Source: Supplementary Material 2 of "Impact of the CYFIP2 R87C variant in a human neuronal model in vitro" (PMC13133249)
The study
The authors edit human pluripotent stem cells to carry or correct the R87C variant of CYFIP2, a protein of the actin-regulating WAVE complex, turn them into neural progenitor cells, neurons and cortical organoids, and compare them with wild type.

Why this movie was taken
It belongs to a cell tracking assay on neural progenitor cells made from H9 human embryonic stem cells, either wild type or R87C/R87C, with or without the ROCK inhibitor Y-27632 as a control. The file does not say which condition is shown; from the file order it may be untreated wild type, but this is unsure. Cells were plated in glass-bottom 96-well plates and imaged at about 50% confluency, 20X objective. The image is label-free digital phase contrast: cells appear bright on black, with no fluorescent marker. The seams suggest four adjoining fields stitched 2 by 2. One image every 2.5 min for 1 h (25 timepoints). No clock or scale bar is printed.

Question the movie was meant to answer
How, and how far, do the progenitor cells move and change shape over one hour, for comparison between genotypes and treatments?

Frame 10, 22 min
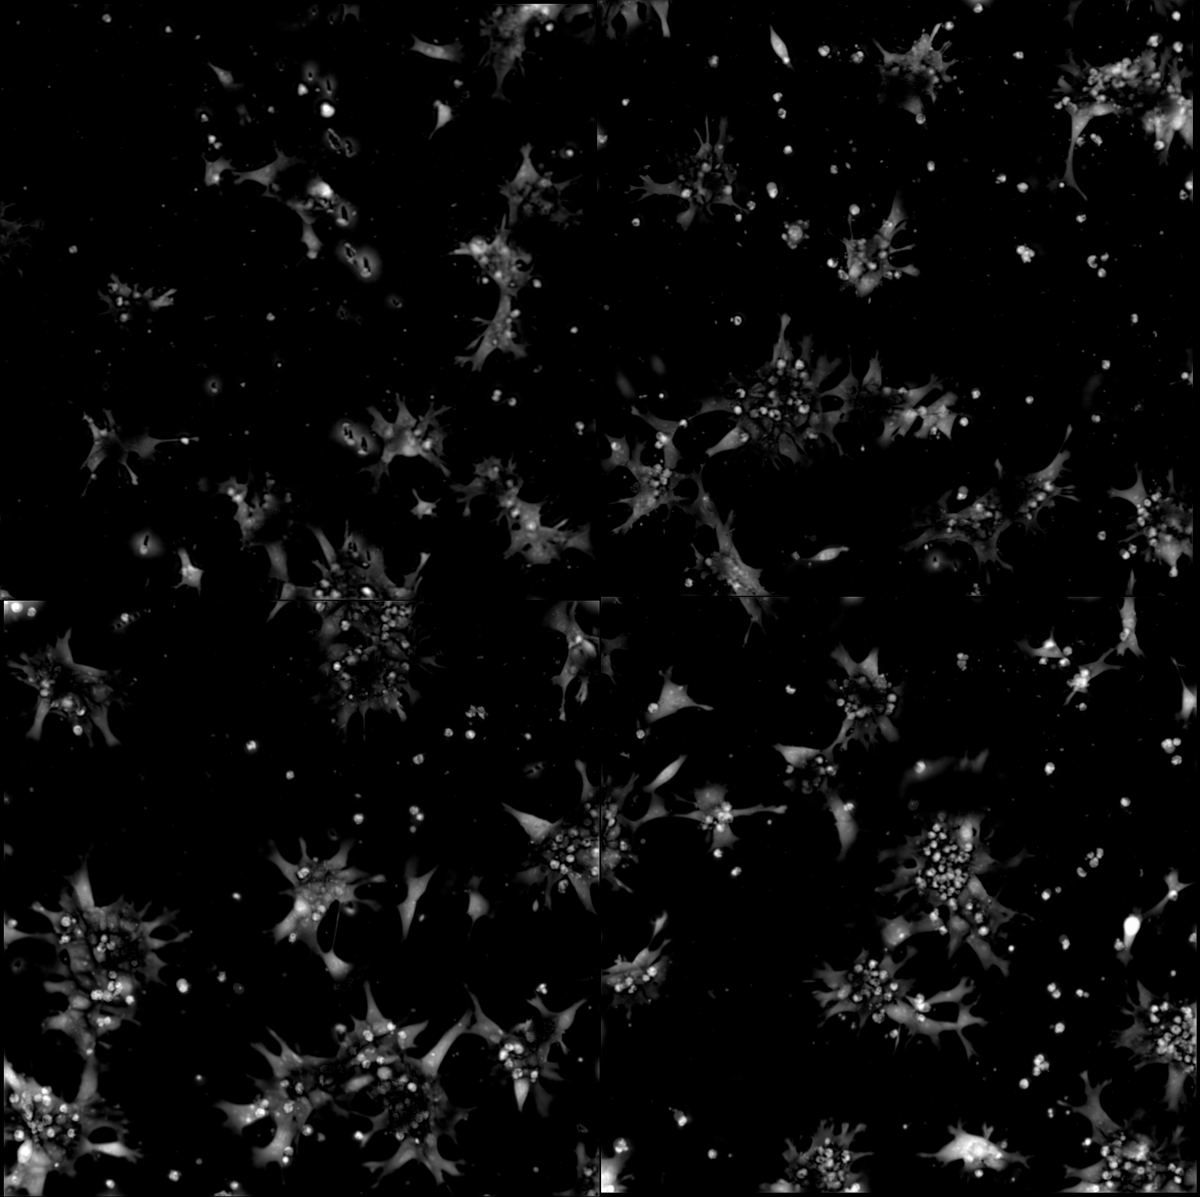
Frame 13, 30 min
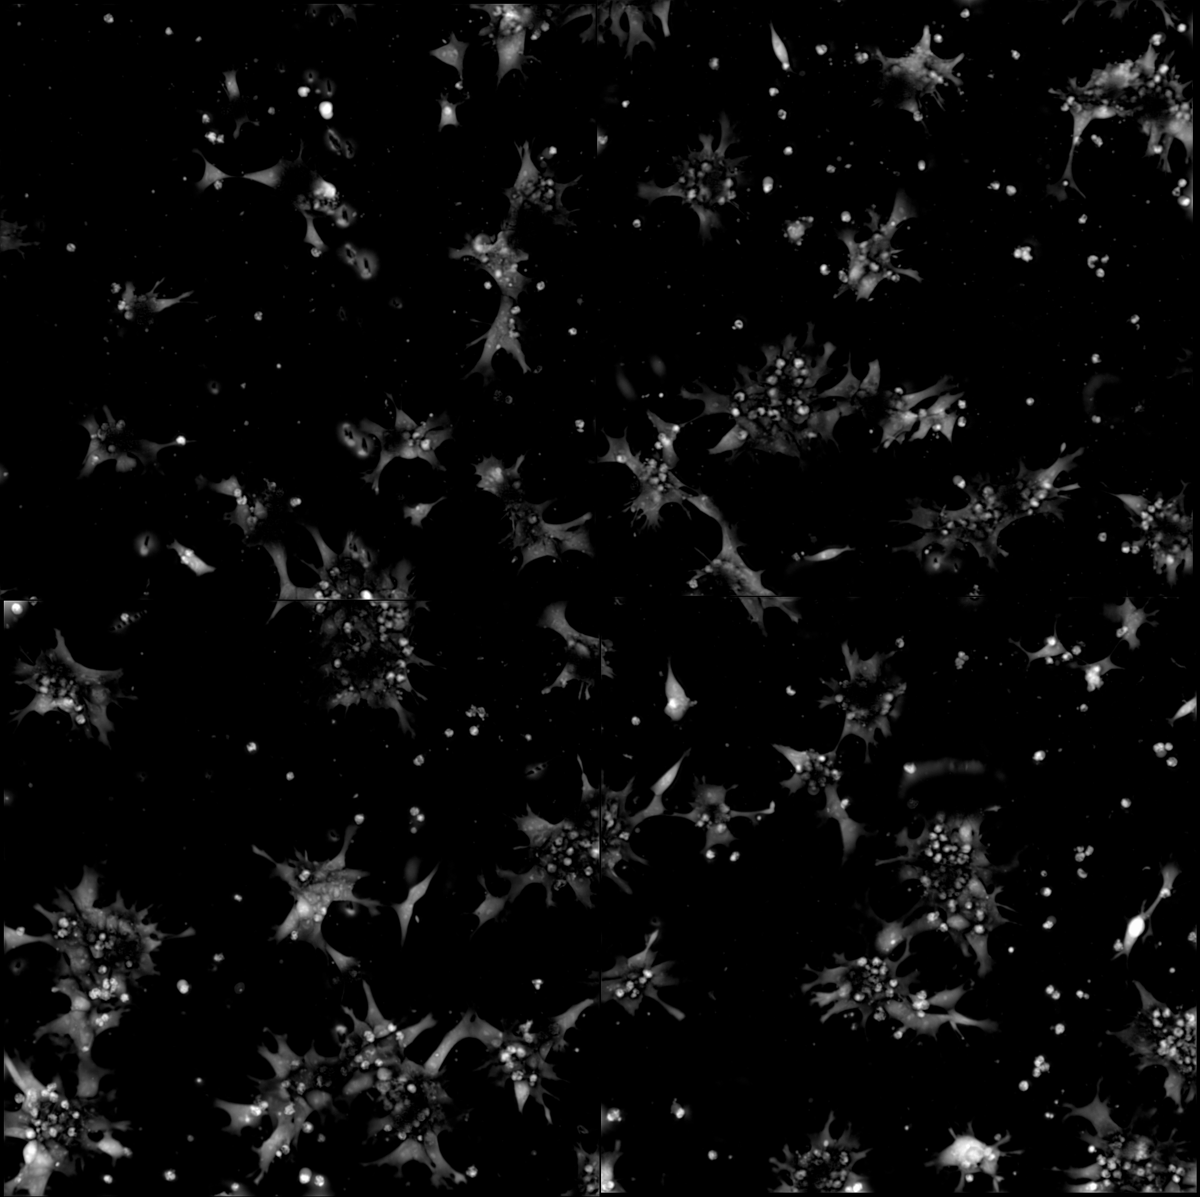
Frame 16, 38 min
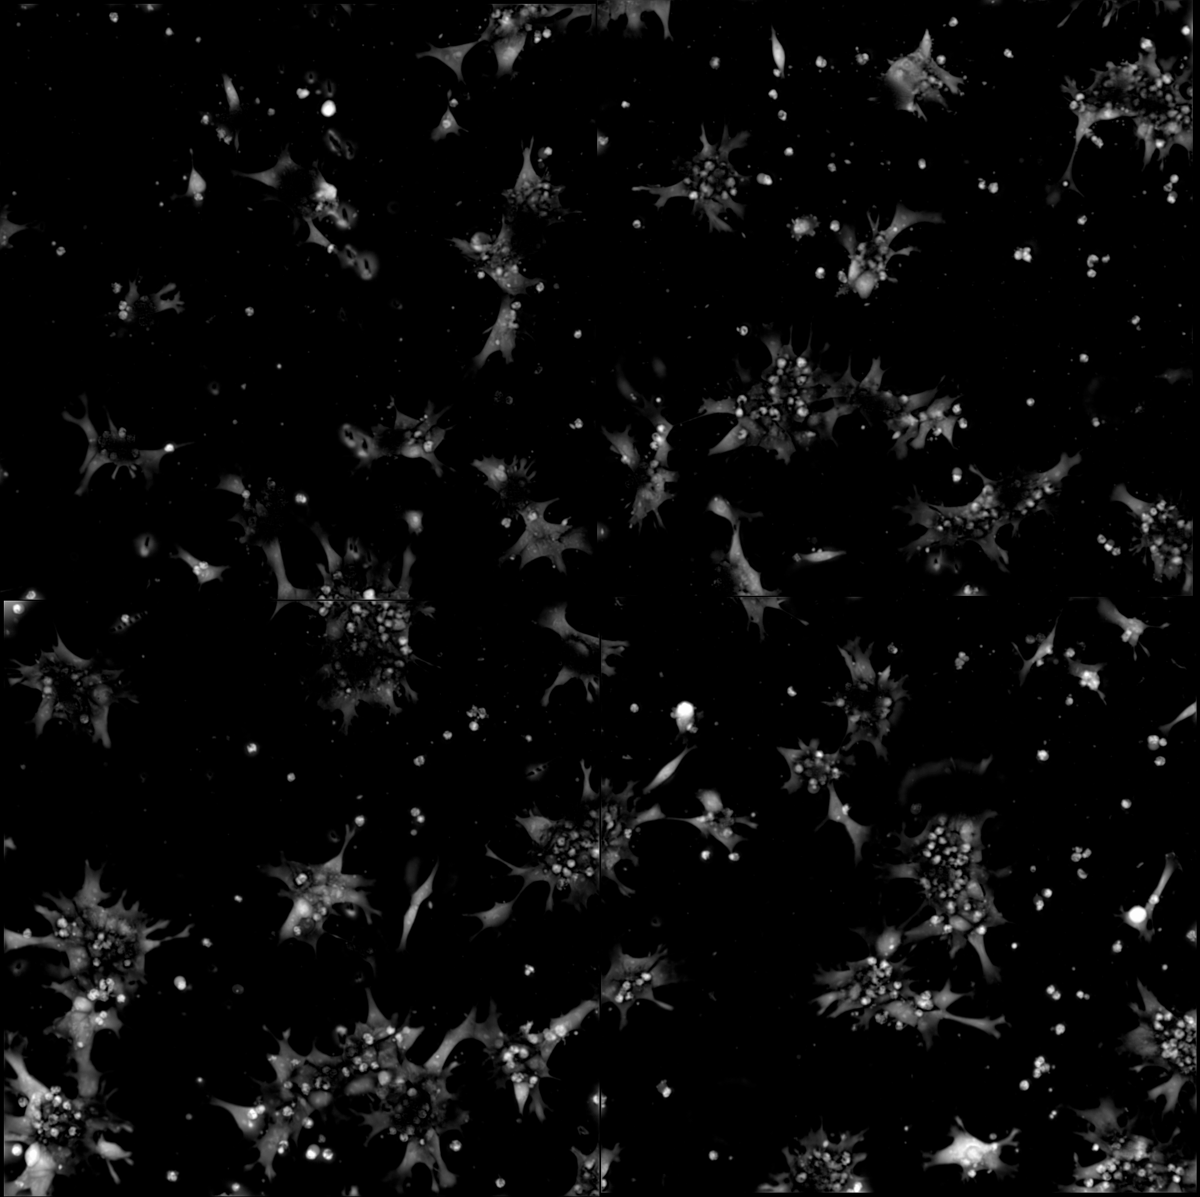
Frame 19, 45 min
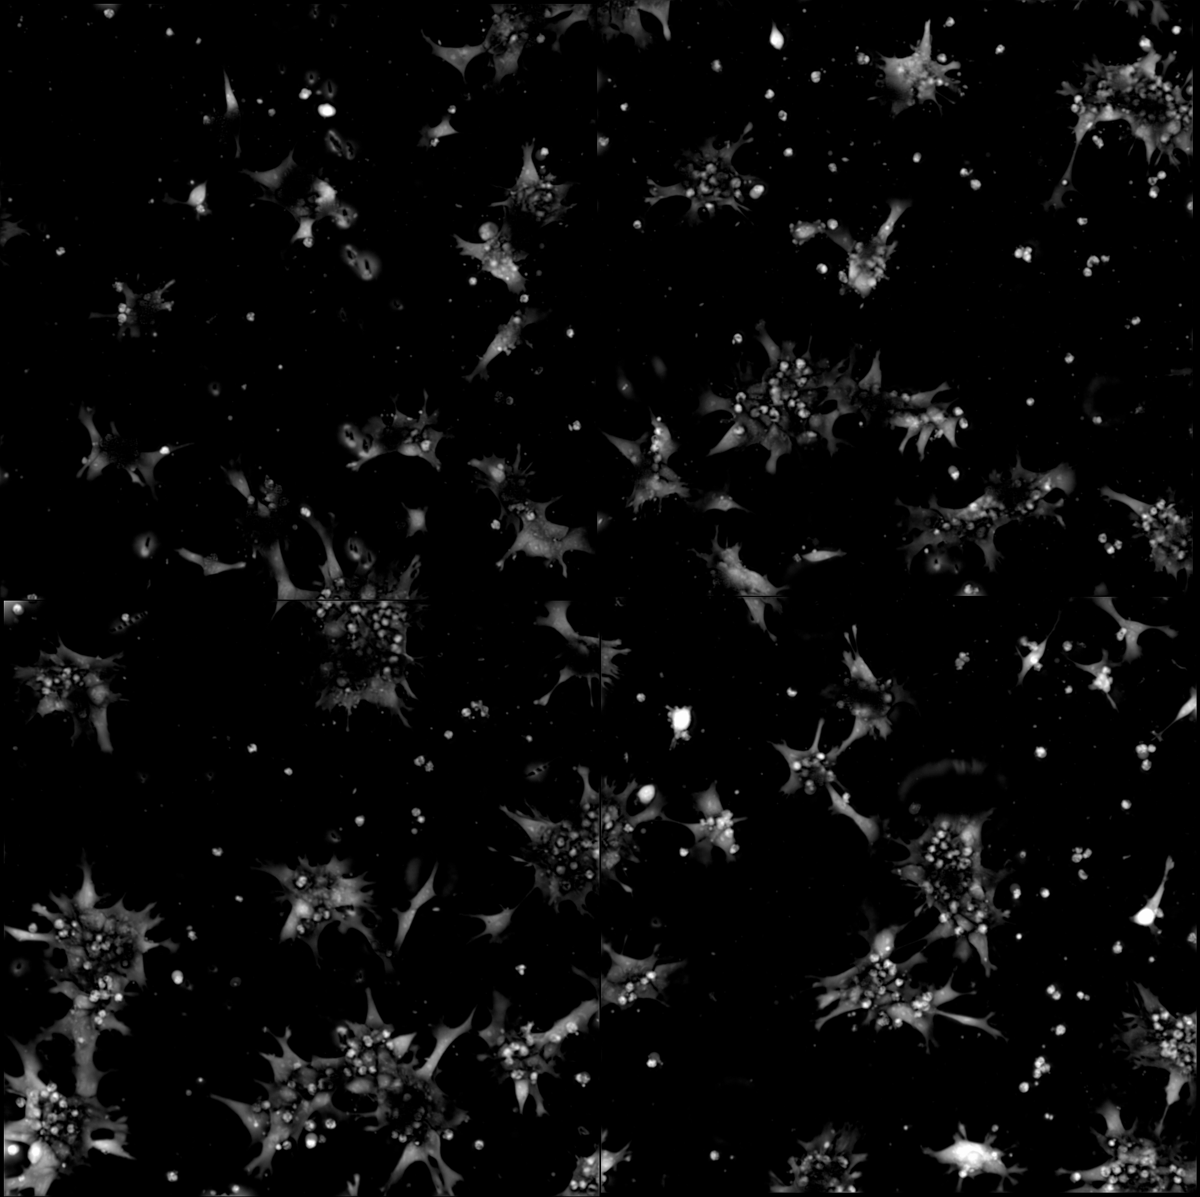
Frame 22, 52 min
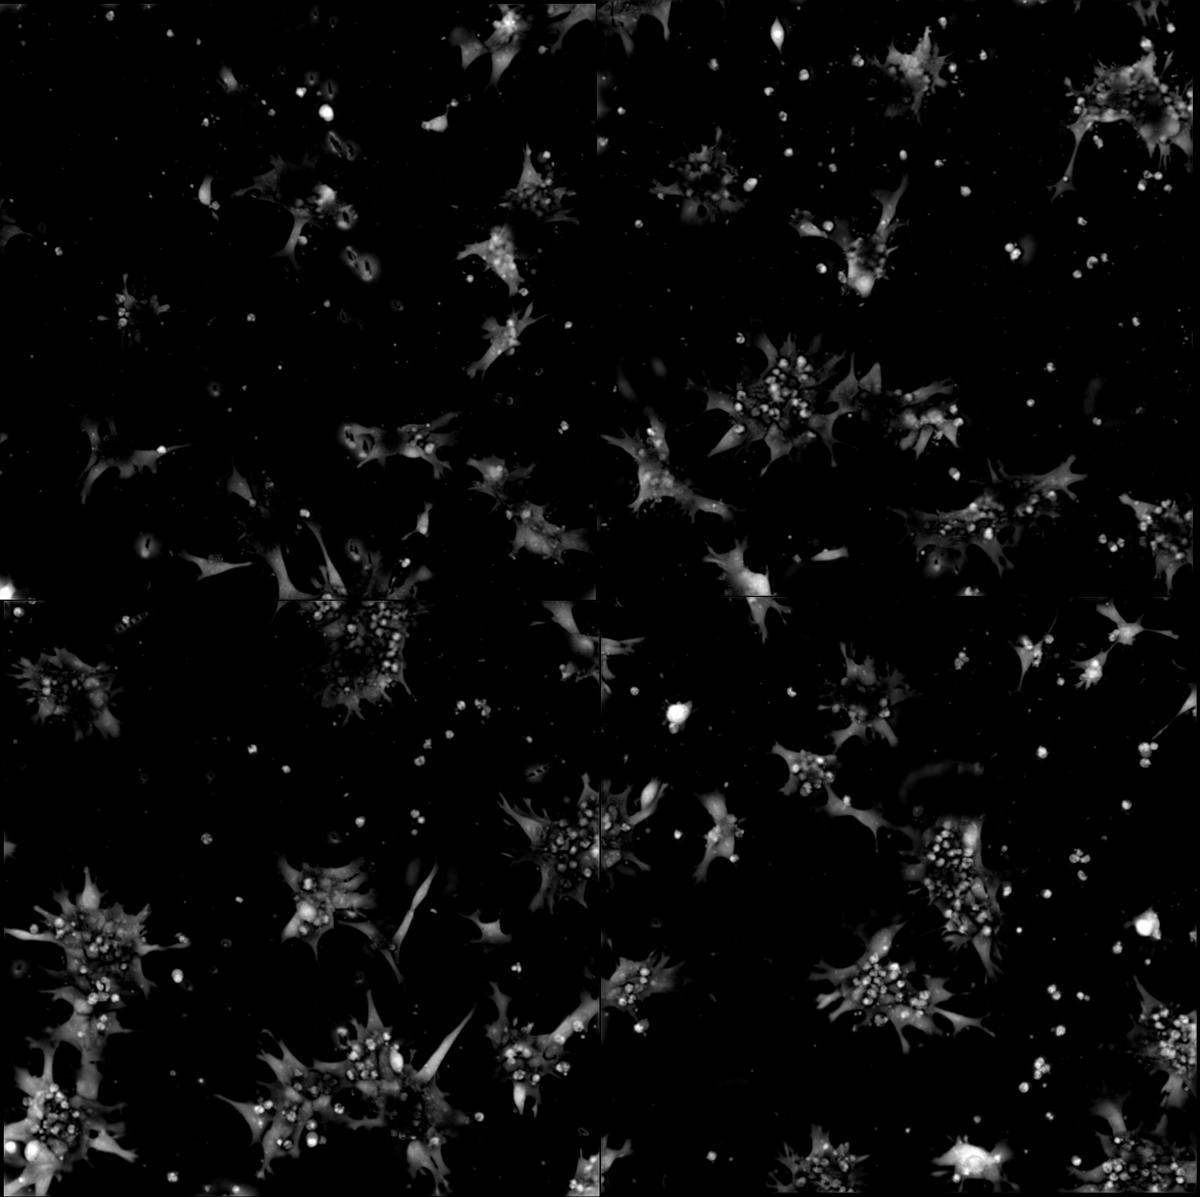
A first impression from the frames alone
Three neighbouring units contract one after another within about 10 minutes. Seen: the lone teardrop cell loses its taper at 32 min and is a bright ball by 38 min. The four-armed cluster still has thin spread arms at 38 min and is compact and brighter at 40 min. The adjacent spindle collapses to an oval by 42 min. The notes treat these as separate events. Known from other work: diffusible lipids such as LPA trigger rapid RhoA/ROCK-driven rounding and process retraction in neural cells, and contact repulsion can do so locally. Inference: a local contractile signal, by contact or secretion, may have spread through this neighbourhood. Coincidence among many remodelling cells is the main alternative, and the spindle's recovery from 50 min shows the state can be transient.

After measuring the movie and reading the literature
Neighbouring cells contract close together, probably by coincidence
Two neighbouring progenitor cells really do pull in and round up within minutes of each other, while a third unit, a nearby cluster, only partly draws in; but sudden retractions are so common in this movie (222 in one hour) that neighbours coincide no more than chance predicts, and cells that touch pull apart no more often than cells that merely come close.

The first reader saw a teardrop-shaped cell, a spindle-shaped cell and a four-armed cluster contract in turn, and suggested a spreading contractile signal. The tests of that idea that could be run came out against it; imaging of RhoA or calcium and receptor block cannot be run here.

Two of the three contractions are real. The teardrop cell shrinks steadily from 1160 px at 25 min to 616 px at 37.5 min and becomes a bright, blebby ball. The spindle is long at 40 min and a ball at 42.5 min, its core going from 41x10 to 17x14 px, and later re-extends. The cluster only partly fits: it shrinks unevenly from about 25 min and regains area at 40 min, just when it was said to collapse, while small round bodies on top brighten. Drift and focus do not explain these changes.

Do neighbours contract together more than chance allows? Shuffling the times of 222 sudden area losses leaves as many close pairs as were observed (124 against 122 at 50-100 px), and triples are not enriched (109 observed, 133 shuffled). The other three movies show no significant excess at these distances. The method registers the spindle collapse, but would find coupling of 10% of events only 23% of the time. For the largest losses there is a slight, non-significant excess (p = 0.12).

One local interaction looked promising. The spindle touches the rounded teardrop cell at 40 min and is 34 px or more away one frame later. I therefore counted every such touch. Touching bodies retreat in 12 of 122 cases, bodies that come near without touching in 37 of 427 (p = 0.72); over four movies, 21 of 313 against 98 of 1490. Movie 3 alone leans towards repulsion and movie 4 the other way. The count does not isolate whole-cell rounding, so this one case may still be repulsion, or recoil after the spindle lost its other attachment. The spindle had also shortened earlier, while the teardrop cell was not rounding.

Rounding by LPA is known in human neuroepithelial cells (PMC2621239) and touch-then-retract in neural crest (PMC5988567). The paper reports population motility only. Two other movies may be mislabelled, so I conclude nothing about the ROCK inhibitor.

Conclusion: ordinary retraction in a busy culture; no evidence for a spreading signal, and none that contact generally triggers retreat.

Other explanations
1. Diffusible LPA/S1P-like signal. For: such ROCK-dependent transient rounding is known in human ES-derived neuroepithelial cells (PMC2621239). Against: no excess clustering; the cell joining spindle to cluster stays spread; the cluster regains area at 40 min. About 0.05. Mechanism untested.

2. Contact repulsion, teardrop to spindle only. For: gap 16 px, touch, then 34 px or more. Against: 1 event; touching does not raise retreat in this movie (12 of 122 against 37 of 427); the spindle also shortened without that contact; it cannot explain the cluster. About 0.2 for that one collapse.

3. Mechanical recoil: the spindle lost its lower attachment at 35-37.5 min and its upper tip at 40-42.5 min. For: the order of detachments. Against: it stayed 41 px long for 2.5 min after the first release. About 0.35 for that collapse; tension was not measured.

4. Mitotic rounding or dying of the teardrop cell. For: a blebby ball that stays compact to 60 min. Against: no division or fragmentation before the end. Possible; would make that event autonomous.

5. Imaging artefact. Against: stable registration and brightness. Below 0.03, though small bright bodies inflate the cluster's 'compact and brighter' look.

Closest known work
Nearest opened: PMC2621239 (passages). LPA and S1P cause transient, ROCK-dependent rounding and aggregation of human ES-derived neuroepithelial cells, blocked by Y-27632; it cites cluster contraction in mouse cortical neuroblasts. Same: cell type and shape change. Differs: added ligand, culture-wide.

PMC5988567 (passages opened): Xenopus neural crest cells collapse protrusions on contact, build tension and separate suddenly. Same: touch then retraction within minutes. Differs: cell type, measured forces.

PMC4398973 (abstract only): contact inhibition in fly hemocytes. PMC5550979 (abstract only): Eph/ephrin repulsion in culture.

PMC13133249 (source): same movie, population motility only.

Left as new: nothing established. One spontaneous touch and recoil between human progenitors is an anecdote that the contact count does not support as a rule.

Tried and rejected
A blob-based rounding detector was dropped: it picked up many small bright bodies and missed the spindle's rounding at 42.5 min. Fixed-box areas mixed neighbouring cells and were replaced by tracked bodies. A first run of the contact test returned nothing and was rewritten.

Clustering below 50 px appeared only in movie 3 (dt<=1: 12 against 4.7, p = 0.004). At that range the same cell retracting again is a likely cause, and it is one of many tests. The opposite nominal contact results in movies 3 and 4 are uncorrected for four tests.

Lost area per foreground is 0.0106 (main) and 0.0078 (movie 1) against 0.0021 and 0.0028 (movies 3, 4). This does not follow the listed drug labels. It would fit ROCK dependence if labels 1 and 4 were exchanged, but density and genotype also differ, with one well each, so no claim is made.

Searches returned no report of a spontaneous contraction spreading between neighbouring neural progenitors.

